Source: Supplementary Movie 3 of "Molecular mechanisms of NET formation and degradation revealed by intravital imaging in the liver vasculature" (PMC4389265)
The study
The authors inject methicillin-resistant Staphylococcus aureus (MRSA) into the bloodstream of mice and image the liver of the living, anaesthetised animal by spinning disk confocal microscopy, to study neutrophils and neutrophil extracellular traps (NETs: extracellular DNA carrying histones and proteases).

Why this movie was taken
It tests the identity of Sytox-positive structures. A title card gives the time as 4 h post MRSA. Sytox Green, a DNA dye that does not enter intact cells, was given i.v. and is read as bright green signal. Hepatocytes are dimmer green from autofluorescence; the dark spaces between their columns are the sinusoids (liver blood vessels). Neutrophils are magenta (Alexa Fluor 750 anti-Ly6G). DNase (2,000 U) is infused i.v. during the recording, at a point indicated in the movie. Single merged view, about 13 min recorded, clock at top right. Scale bar 20 µm. The mouse genotype is not stated for this movie.

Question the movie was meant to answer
Where is the bright Sytox Green signal relative to vessels and neutrophils, and does it change or stay the same after DNase is infused?

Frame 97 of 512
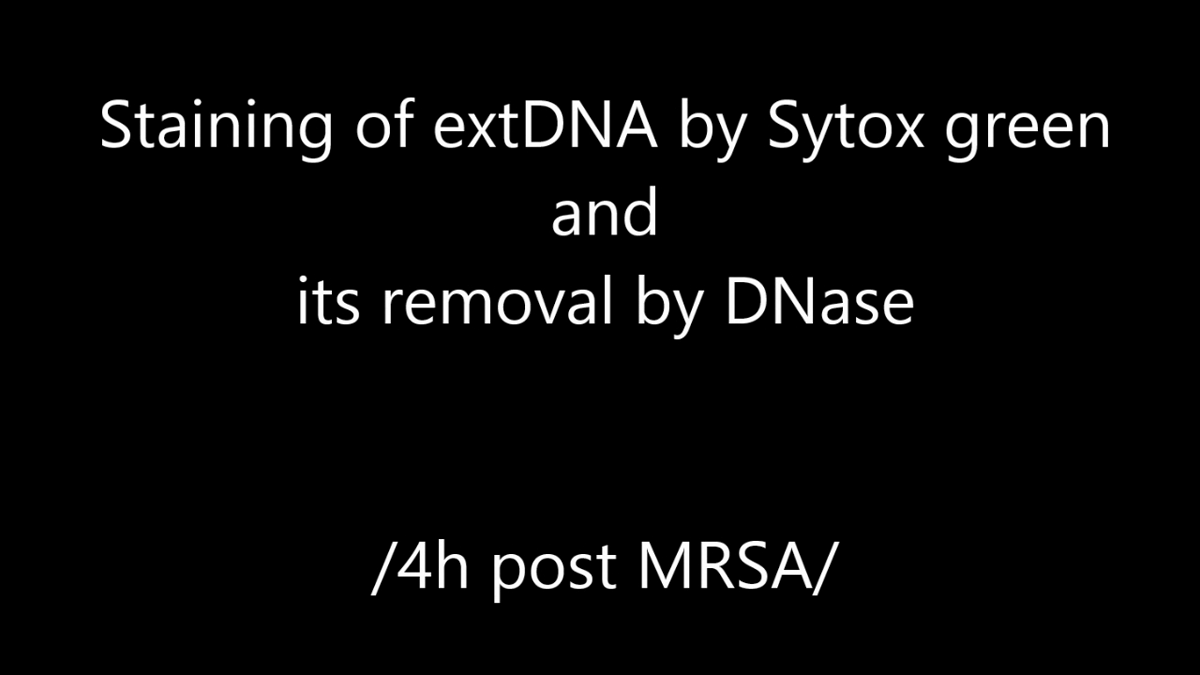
The liver filters blood through sinusoids, narrow, slow-flowing vessels running between plates of hepatocytes and lined by fenestrated endothelium and resident Kupffer cells, which capture most circulating bacteria. In other work on bloodstream S. aureus infection, neutrophils crawl into these vessels within hours and adhere, and some expel chromatin as NETs. The DNA forms the scaffold, and the attached histones and proteases can trap bacteria but also injure endothelium and hepatocytes. NETs can stay fixed to the vessel wall, reportedly partly through von Willebrand factor, even under flow.

Here Sytox Green reports DNA that no intact membrane shields. That includes NETs, but also nuclei of dead neutrophils, endothelial cells or hepatocytes, so the dye alone cannot name the source. Infused DNase tests this: it should cut exposed DNA strands in the vessel quickly, while condensed chromatin inside a dying cell would probably resist longer. Even a loss would show accessible DNA, not prove that neutrophils released it.

The frame is only a title card placing the animal at 4 h after MRSA, when neutrophil recruitment is probably well established. No tissue is visible yet, so the card's "removal by DNase" is the authors' claim, still to be checked.

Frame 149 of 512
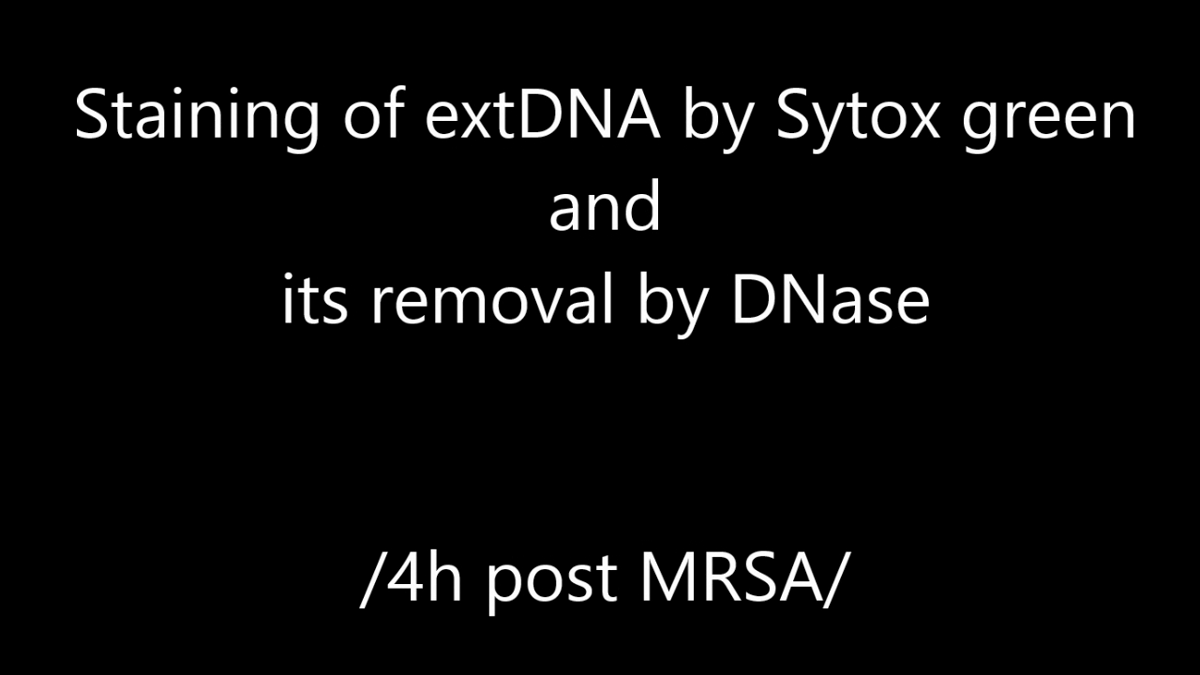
The liver is still out of view: the title card persists through this interval, so no neutrophil, sinusoid or Sytox-positive structure can be assessed yet, and nothing here supports or weakens the claim that DNase removes the extracellular DNA.

When tissue appears, the recording before DNase will matter most, because it shows whether the DNA signal is stable on its own. Sinusoidal blood flow could carry off loosely held strands, and Sytox could fade under illumination, so only a loss that begins after the infusion and spares hepatocyte autofluorescence would point to enzymatic cutting. Neutrophils that stay in place while nearby DNA disappears would further argue against simple tissue drift or a shift in focus.

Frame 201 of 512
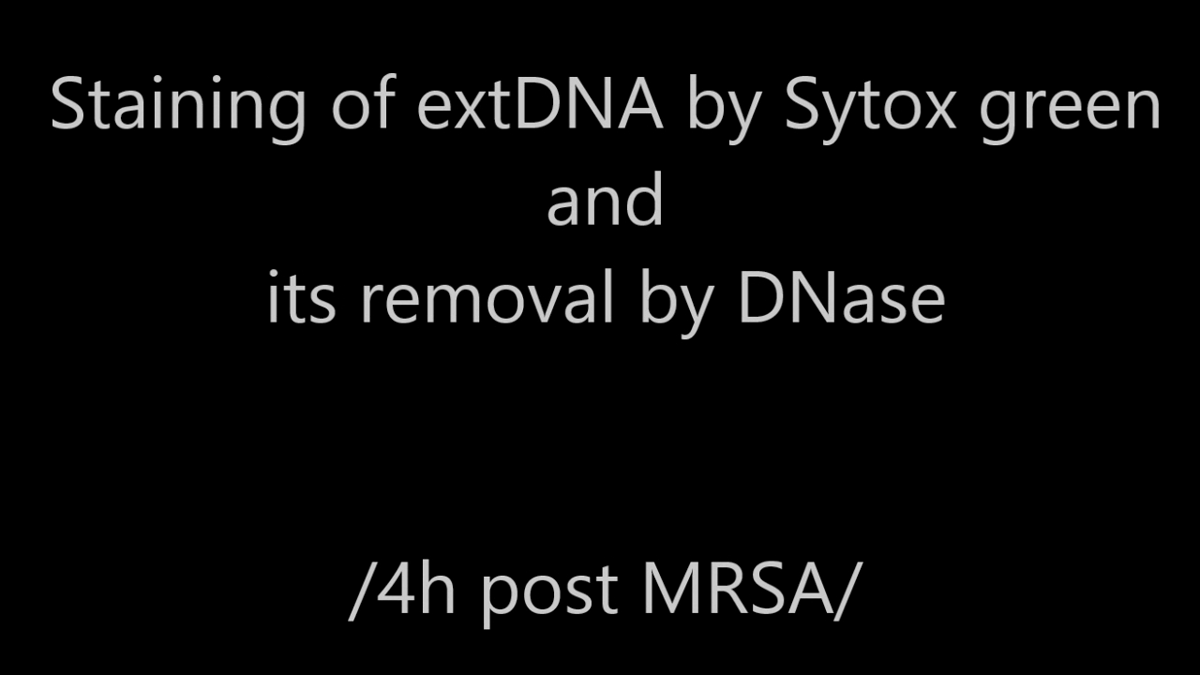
The liver has still not come into view: only the title card is shown, now starting to fade, so this interval says nothing about the neutrophils, the sinusoids or any extracellular DNA, and the effect of DNase remains untested.

Once tissue appears, the shape and position of the Sytox-positive material will help name its source. DNA released by neutrophils into a vessel would probably lie as irregular patches or strands along the sinusoid wall, beside or overlapping Ly6G-positive cells. A compact, rounded, nucleus-sized signal within a hepatocyte plate would instead suggest a dead hepatocyte. DNA lying away from any neutrophil would remain ambiguous, because in other work NETs can stay on the endothelium after the cell that released them has moved on or broken up.

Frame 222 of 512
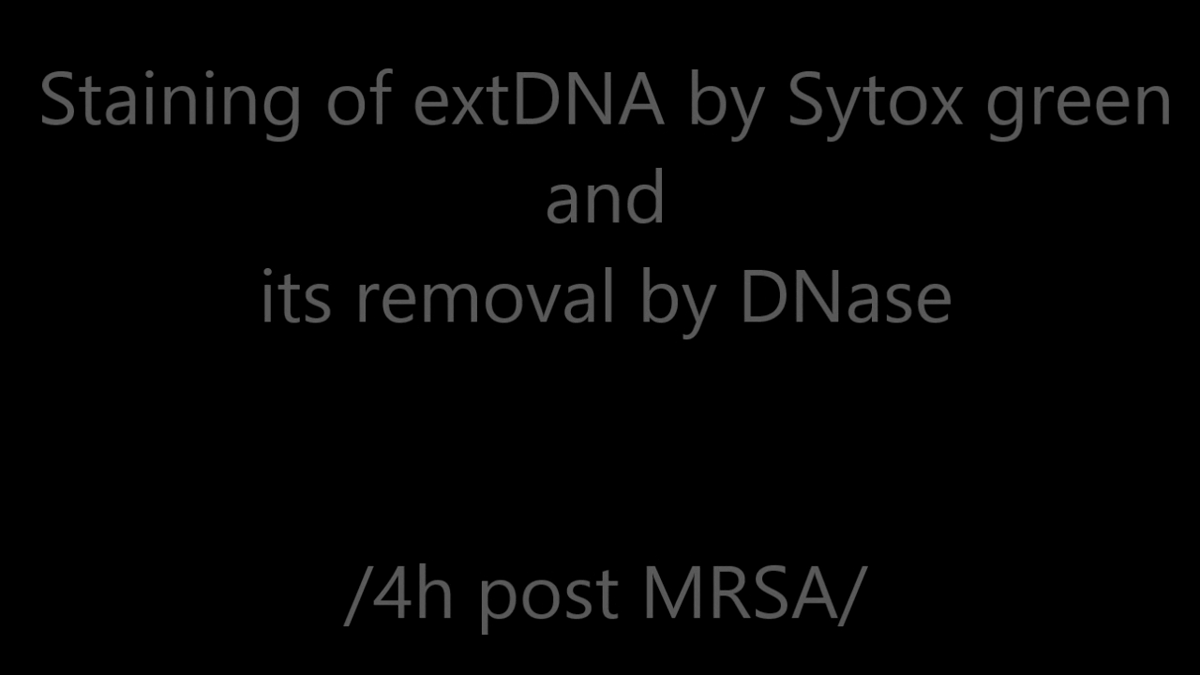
The liver is still hidden while the title card fades further, so nothing has been learned about neutrophils, sinusoids or Sytox-positive DNA. The dimming belongs to the text and says nothing about DNA loss.

One limit of the coming test is worth keeping in mind. DNase cuts the DNA backbone, and the flowing blood would then probably carry the fragments away, so Sytox signal could disappear without every strand being fully digested. The dye also reports only the DNA part of a NET. In other work on NETs in liver vessels, histones and neutrophil elastase can stay bound to the vessel wall after DNase treatment. Even a complete loss of Sytox signal here would therefore not show that the proteins able to injure endothelium and hepatocytes had gone too.

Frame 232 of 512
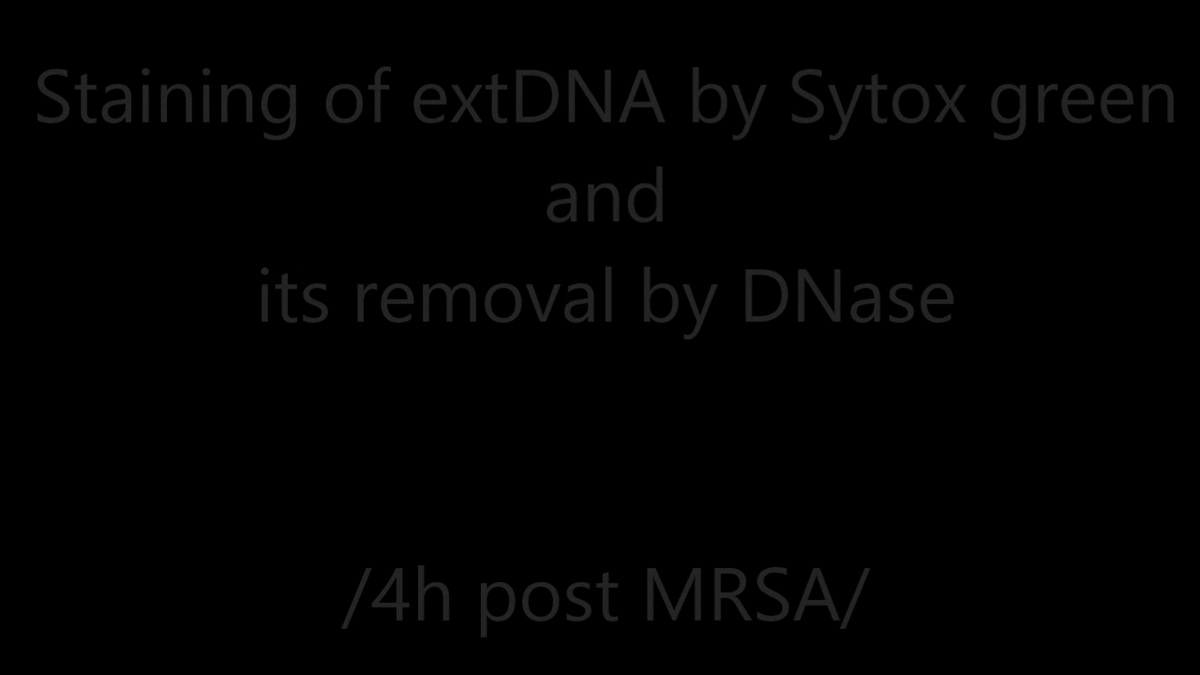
The liver remains out of view as the title card fades almost to black, so the neutrophils, sinusoids and any Sytox-positive DNA still cannot be assessed, and the effect of DNase is untested.

One further point bears on reading the recording. Plasma already contains host DNases, and in other work DNase1 and DNase1L3 degrade NETs in the circulation. Any extracellular DNA present at 4 h would therefore reflect a balance between release and clearance, and the infused enzyme would probably tip that balance rather than introduce a new process. If neutrophils are still releasing DNA, fresh signal could appear even while older material is being cut, provided enough dye remains in the blood.

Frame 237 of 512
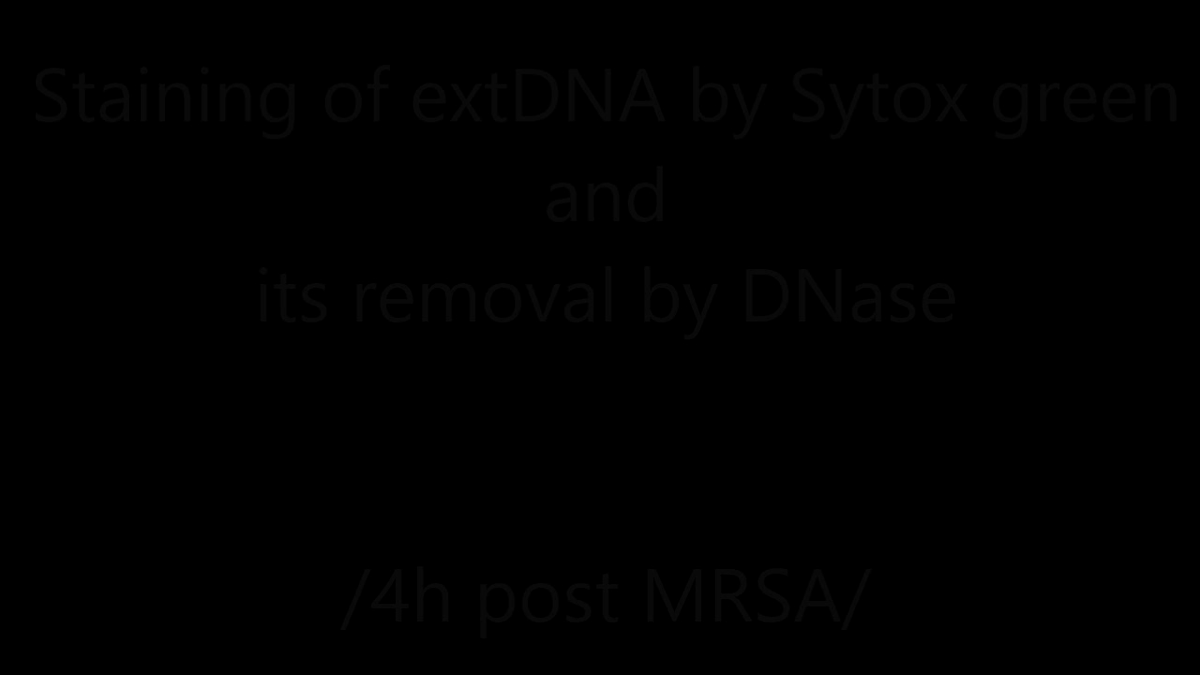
The liver still cannot be seen: only the last trace of the title card remains, so this interval holds no evidence about neutrophils, sinusoids or extracellular DNA, and the effect of DNase stays untested.

One point about access will matter once tissue appears. In the liver, sinusoidal endothelium has open fenestrae and no conventional basement membrane, so both Sytox and infused DNase, a protein of roughly 30 kDa, can probably pass from blood into the space of Disse and reach the hepatocyte surface. DNA lying just outside the vessel lumen could therefore also be stained and cut, and sensitivity to DNase alone would not place it inside the sinusoid. Its position relative to the dark vessel channels and the Ly6G-positive neutrophils has to supply that information.

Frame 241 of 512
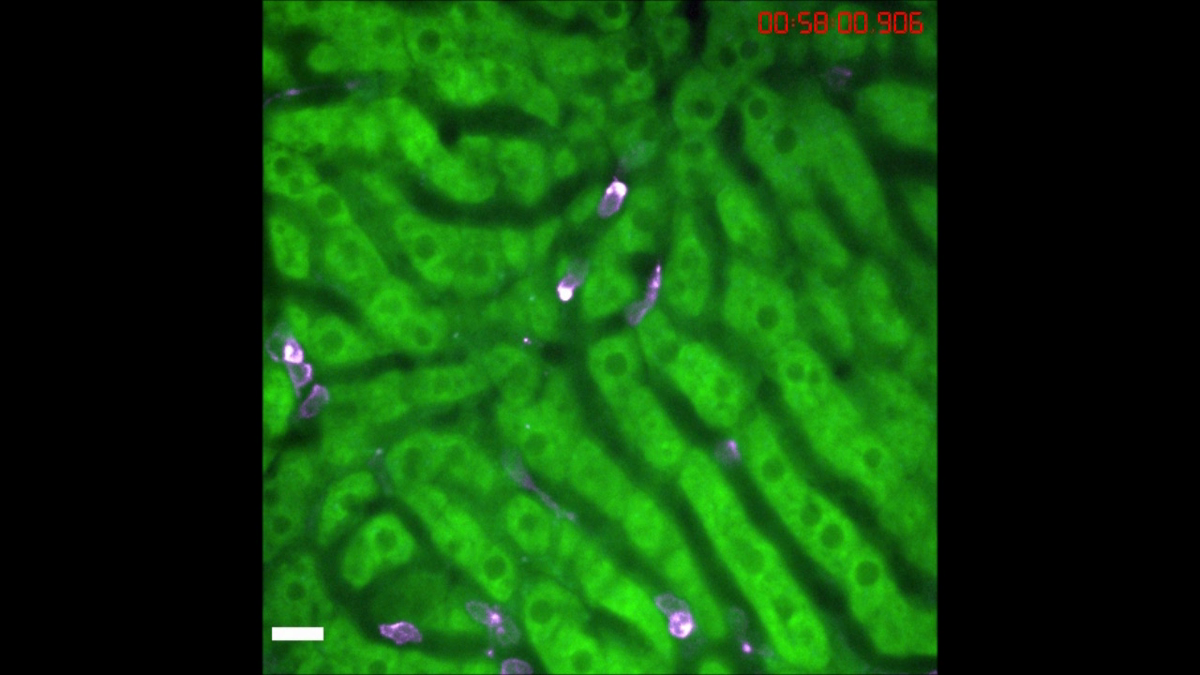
The liver is now in view, and neutrophils have settled inside its sinusoids: about a dozen Ly6G-positive cells lie singly or in small groups in the dark channels between hepatocyte plates. Some are stretched along the vessel, and several concentrate Ly6G at one end. In other work, crawling neutrophils gather surface proteins at the rear, so these may be polarised, adherent cells, but one frame cannot show crawling.

The hepatocytes look intact, with dark round nuclei inside autofluorescent cytoplasm. If Sytox is already circulating, those nuclei are excluding it. No extensive bright extracellular DNA stands out along the sinusoids. Whitish areas on a few neutrophils could be Sytox overlapping Ly6G or simply very strong signal, and the scattered pale specks are too small to identify. Either little DNA is exposed here or the dye has not yet arrived. The 58 min clock reading probably counts from the start of imaging, not from infection.

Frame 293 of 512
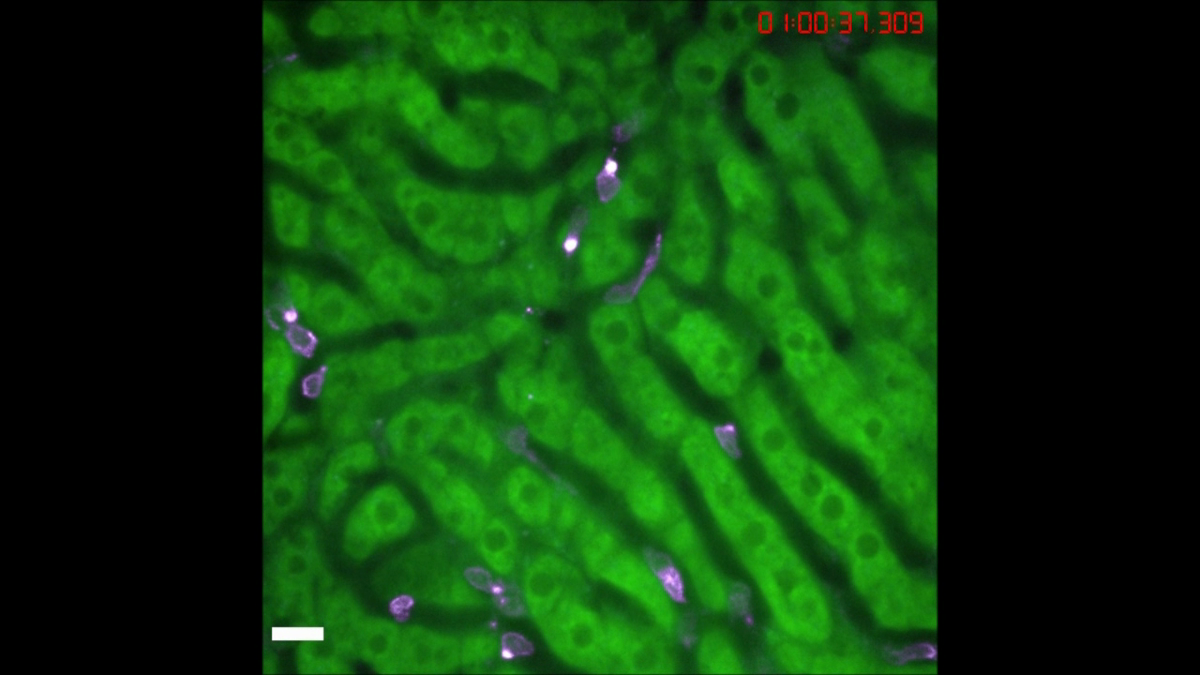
The neutrophils are alive and remodelling inside the sinusoids, and a few creep along the vessel while the liver itself shifts by about half a scale bar. Measured against neighbouring hepatocytes, several cells shift by only a few micrometres in roughly 2.6 min, much slower than free flow. Of two cells near the vessel junction, the lower moves toward the upper, each with its brightest Ly6G pole trailing. The upper cell's pole narrows into a round knob behind a wider body, a neighbour extends a process around a hepatocyte, and another cell rounds up. This supports polarised, adherent neutrophils with Ly6G gathered in the uropod, the contractile rear, probably squeezed by actomyosin.

Because those whitish caps travel with their cells, they are more likely intense Ly6G than DNA fixed to the wall, though overlapping Sytox remains possible. No extended extracellular DNA appears, hepatocyte nuclei stay dark, and no DNase infusion is marked yet.

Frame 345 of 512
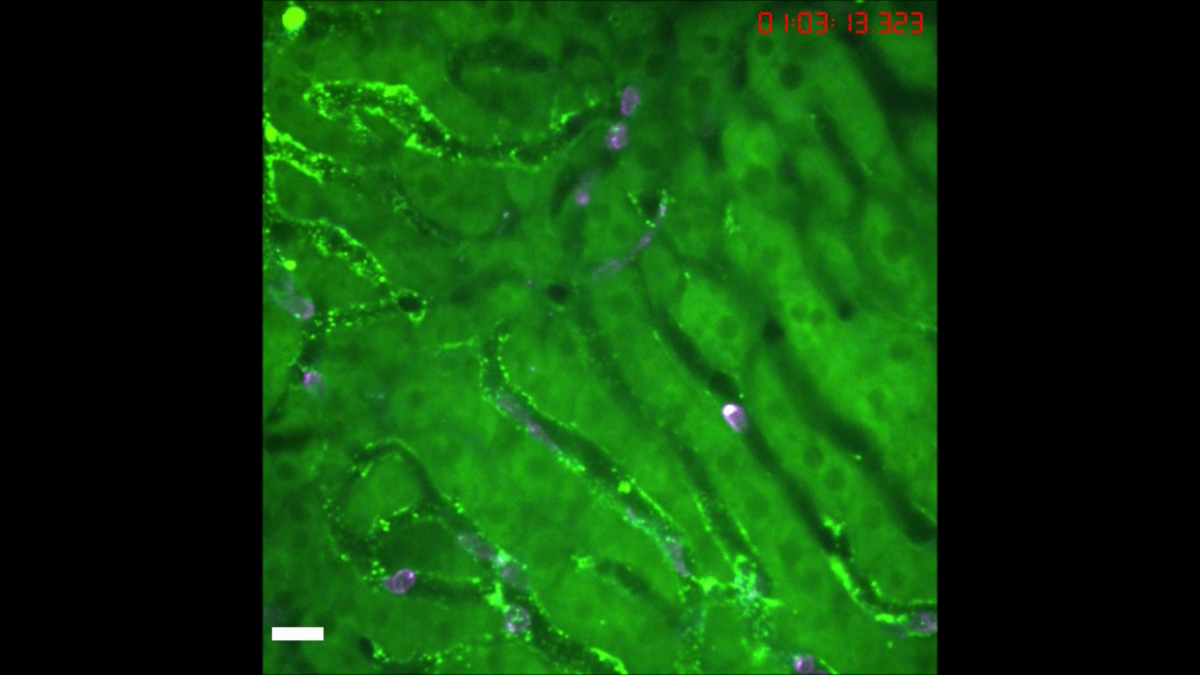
Sytox has now reached the sinusoids, exposing DNA on their walls that was probably there already. Nothing stains until about 1:01:43. The first beads appear at the left and lower edges by 1:01:49 to 1:01:55; by 1:02:25 they line many vessels, with the central sinusoid about 5 s behind the upper-left ones. A front this fast and vessel-following fits dye arriving with the blood better than simultaneous NET release; in later work the dye was given during imaging because it stains DNA at once (PMC6974625). The earlier absence of extended DNA therefore meant little, and the whitish caps were probably Ly6G alone.

The beads and short strands trace both sides of open lumens, clumping beside neutrophils at the lower junction but also lining stretches without any, as expected if NETs stay on endothelium. Most neutrophils show no whole-nucleus staining, so their membranes are probably intact. The few compact, round bodies at upper left may instead be dead-cell nuclei. The pattern then holds, with patches appearing in a few more vessels while the lower-left beads begin to dim. The sparsely labelled upper-right sinusoids may lack DNA or receive less dye. No DNase is marked yet, so non-DNA dye binding remains possible.

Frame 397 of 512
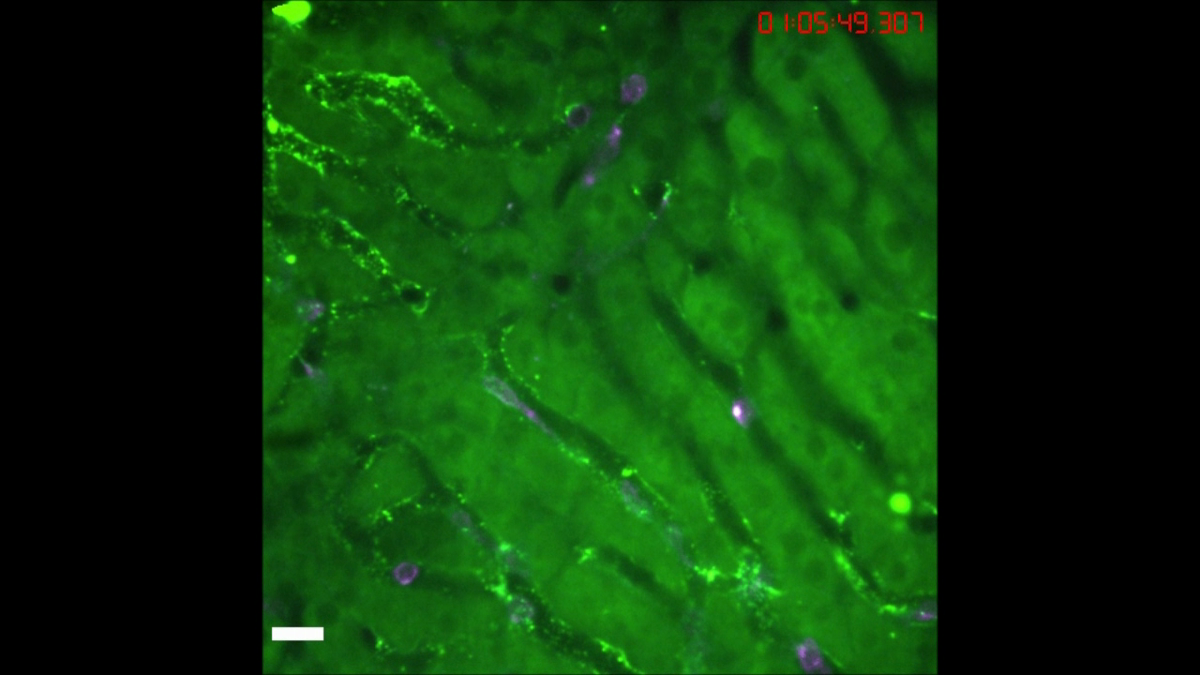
The DNA lining the sinusoids holds its place against blood flow but loses Sytox signal unevenly, before any DNase infusion is marked. The same beads, strands and junctional clumps persist for about 2.6 min, as expected of wall-anchored material. In the upper-left vessels they dim by about 17%, little more than hepatocyte autofluorescence (12 to 17%), which fits bleaching. In the lower and central vessels they lose roughly a third to a half, so dye unbinding, clearance of free dye, a focus change or slow loss of DNA must probably contribute. Later loss must clearly exceed this decline in speed.

One Sytox-positive body behaves differently. It appears in a right-hand sinusoid by 1:04:31, slightly elongated, then rounds up about 11 µm away by 1:04:37 and stays put. At roughly 8 µm across and compact, it is probably a dead cell or nucleus carried in by the blood and lodged there, not a spread NET.

Neutrophils keep remodelling: one now occupies the DNA-lined sinusoid beside the upper group, with a Ly6G rim around a Sytox-negative centre. Its membrane is probably intact, so nearby DNA need not be its own.

